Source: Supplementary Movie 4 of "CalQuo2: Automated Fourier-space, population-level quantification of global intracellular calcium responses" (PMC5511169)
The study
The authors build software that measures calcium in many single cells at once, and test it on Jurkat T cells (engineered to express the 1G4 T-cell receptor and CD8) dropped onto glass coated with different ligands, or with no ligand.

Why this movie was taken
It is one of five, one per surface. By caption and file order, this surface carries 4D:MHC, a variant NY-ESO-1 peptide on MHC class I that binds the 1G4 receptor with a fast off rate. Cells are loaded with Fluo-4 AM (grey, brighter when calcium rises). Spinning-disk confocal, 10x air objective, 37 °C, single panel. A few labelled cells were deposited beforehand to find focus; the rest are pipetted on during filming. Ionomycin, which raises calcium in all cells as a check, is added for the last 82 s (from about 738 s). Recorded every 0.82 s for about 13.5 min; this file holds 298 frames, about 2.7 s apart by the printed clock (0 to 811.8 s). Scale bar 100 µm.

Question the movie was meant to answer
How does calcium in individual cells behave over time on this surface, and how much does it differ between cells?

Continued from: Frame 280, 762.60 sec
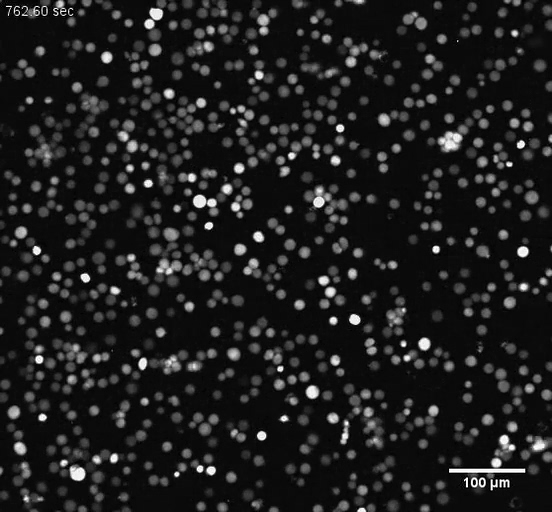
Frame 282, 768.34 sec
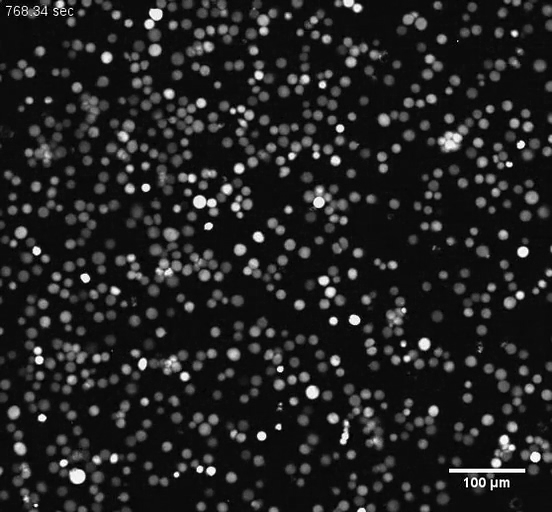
The Jurkat population has almost stopped climbing and is approaching a shared, intermediate calcium level. Typical cells gained only about a tenth more signal between 763 and 768 s, after more than doubling in the previous few seconds, and many stay well below the brightest cells. Ionomycin may have largely emptied their stores, with PMCA now balancing entry, although the drug could still be mixing. Unequal dye loading also means this uneven plateau need not reflect unequal calcium.

Several apparent gains and losses are cells moving, not signalling. A blurred bright group gave way to a sharp bright cell among dimmer ones by 765 s, and a few other bright cells shifted by several µm while most stayed put. Fluid from the addition probably disturbed loosely attached cells.

One compact cell, still bright at 765 s, left only faint, ragged specks by 768 s. It had brightened slowly and steadily for minutes before the drug, as a leaking cell would. Membrane rupture and dye loss would explain its end, supporting the suspicion that some persistently bright cells were damaged, though detachment leaving fragments is possible.

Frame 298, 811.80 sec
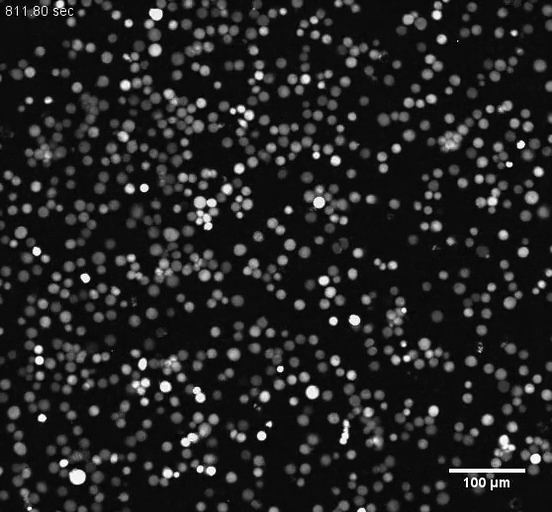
The Jurkat population still shares an intermediate calcium level at the end of filming, but it is no longer uniformly steady. Most cells keep nearly all of their ionomycin signal, while several of the brightest decline in place: the isolated cell that had pulsed repeatedly earlier faded gradually from about 782 s to a dim, mottled disc, and a bright clump also dimmed. PMCA clearance or slowing Orai1 entry could explain these falls, as could dye leakage.

Leakage looks likelier in a few intermediate cells that became faint, irregular remnants, one by about 790 s, perhaps because calcium overload damaged their membranes.

Several very bright cells appear in previously bare spots from about 797 s, probably late-settling or dislodged cells already loaded with calcium, rather than new 4D-triggered responses.

Nearly every cell that was quiet before the drug rose with it, including most of the very few that had never flared, so the late quiet reflected low calcium rather than lost dye. Most of these cells had also responded earlier, typically to a brighter peak than ionomycin now produces. Attributing the earlier pulses to 1G4 still requires the ligand-free surface.

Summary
Jurkat cells landing on 4D:MHC showed a fast response in most cells, followed by sparse single-cell pulses. From other work, 1G4 and CD8 binding activates Lck, ZAP-70 and PLCγ1. IP3 then empties ER calcium, Orai1 can sustain entry, and PMCA and SERCA clear it. Fluo-4 reports only the calcium, so these steps are inferred.

Cells arrived by 21 s. About half had landed by 33 s and two-thirds by 44 s, with stragglers to about 100 s. A minority brightened by 61 s, and many more switched abruptly until the response peaked near 115 s, when about six cells in ten were clearly raised. Losses then outnumbered gains, and strongly bright cells fell from about 125 s. By 396-604 s only about one cell in twenty was raised at a time. Cells brightened together by 759-763 s, about 20 s after ionomycin's stated addition, and mostly held an intermediate signal to 811.8 s.

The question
Cells differ more in when, how often and for how long they respond than in whether they do. About 87% of tracked cells showed a large rise before ionomycin. Among cells seen to land, the rise usually began 40-70 s later (median about 55 s). The first high period typically lasted 50-100 s, though some flares faded within 5-10 s. Neighbours were no more synchronous than random pairs. Amplitude is uncertain because dye loading varies and bright cells saturate. Ionomycin raised nearly all quiet cells, so dye loss does not explain their silence.

In the paper's ligand-free movie, about 70% of tracked cells also rose, but later after landing (median about 130 s, widely spread) and more briefly (about 25 s). The speed, synchrony and duration of the early response can therefore be credited to 4D; the mere occurrence of a pulse cannot. This compares single movies with different landing times.

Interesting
1. Late pulses were rarer on 4D than without ligand: in each 100 s between 400 and 700 s, 7-10% of cells pulsed here against 27-37% on ligand-free glass. The early response may leave cells less excitable, through receptor downregulation or altered stores, or adhesion may differ. I am confident of the counts but not of the cause. Replicates, with surface 1G4 and store content measured after the first response, would test it.

2. About four cells in five peaked higher during the early response than under ionomycin, despite saturation. Incomplete drug delivery, bleaching, dye loss or reduced stores could explain this. I am confident of the difference. A ratiometric indicator, with ionomycin added early or late at several doses, would test the cause.

3. A few cells pulse repeatedly in place on different timescales: one flickered about every 10 s near 123-142 s, and a large one rose near 279, 355, 410, 459 and 536 s. In other work, Jurkat cells combine fast IP3-receptor and slow Orai1-dependent oscillations (PMC10641176). I am confident of the repeats but not of that match. Faster imaging of single cells, with calcium removed outside or Orai1 blocked, would separate the two.

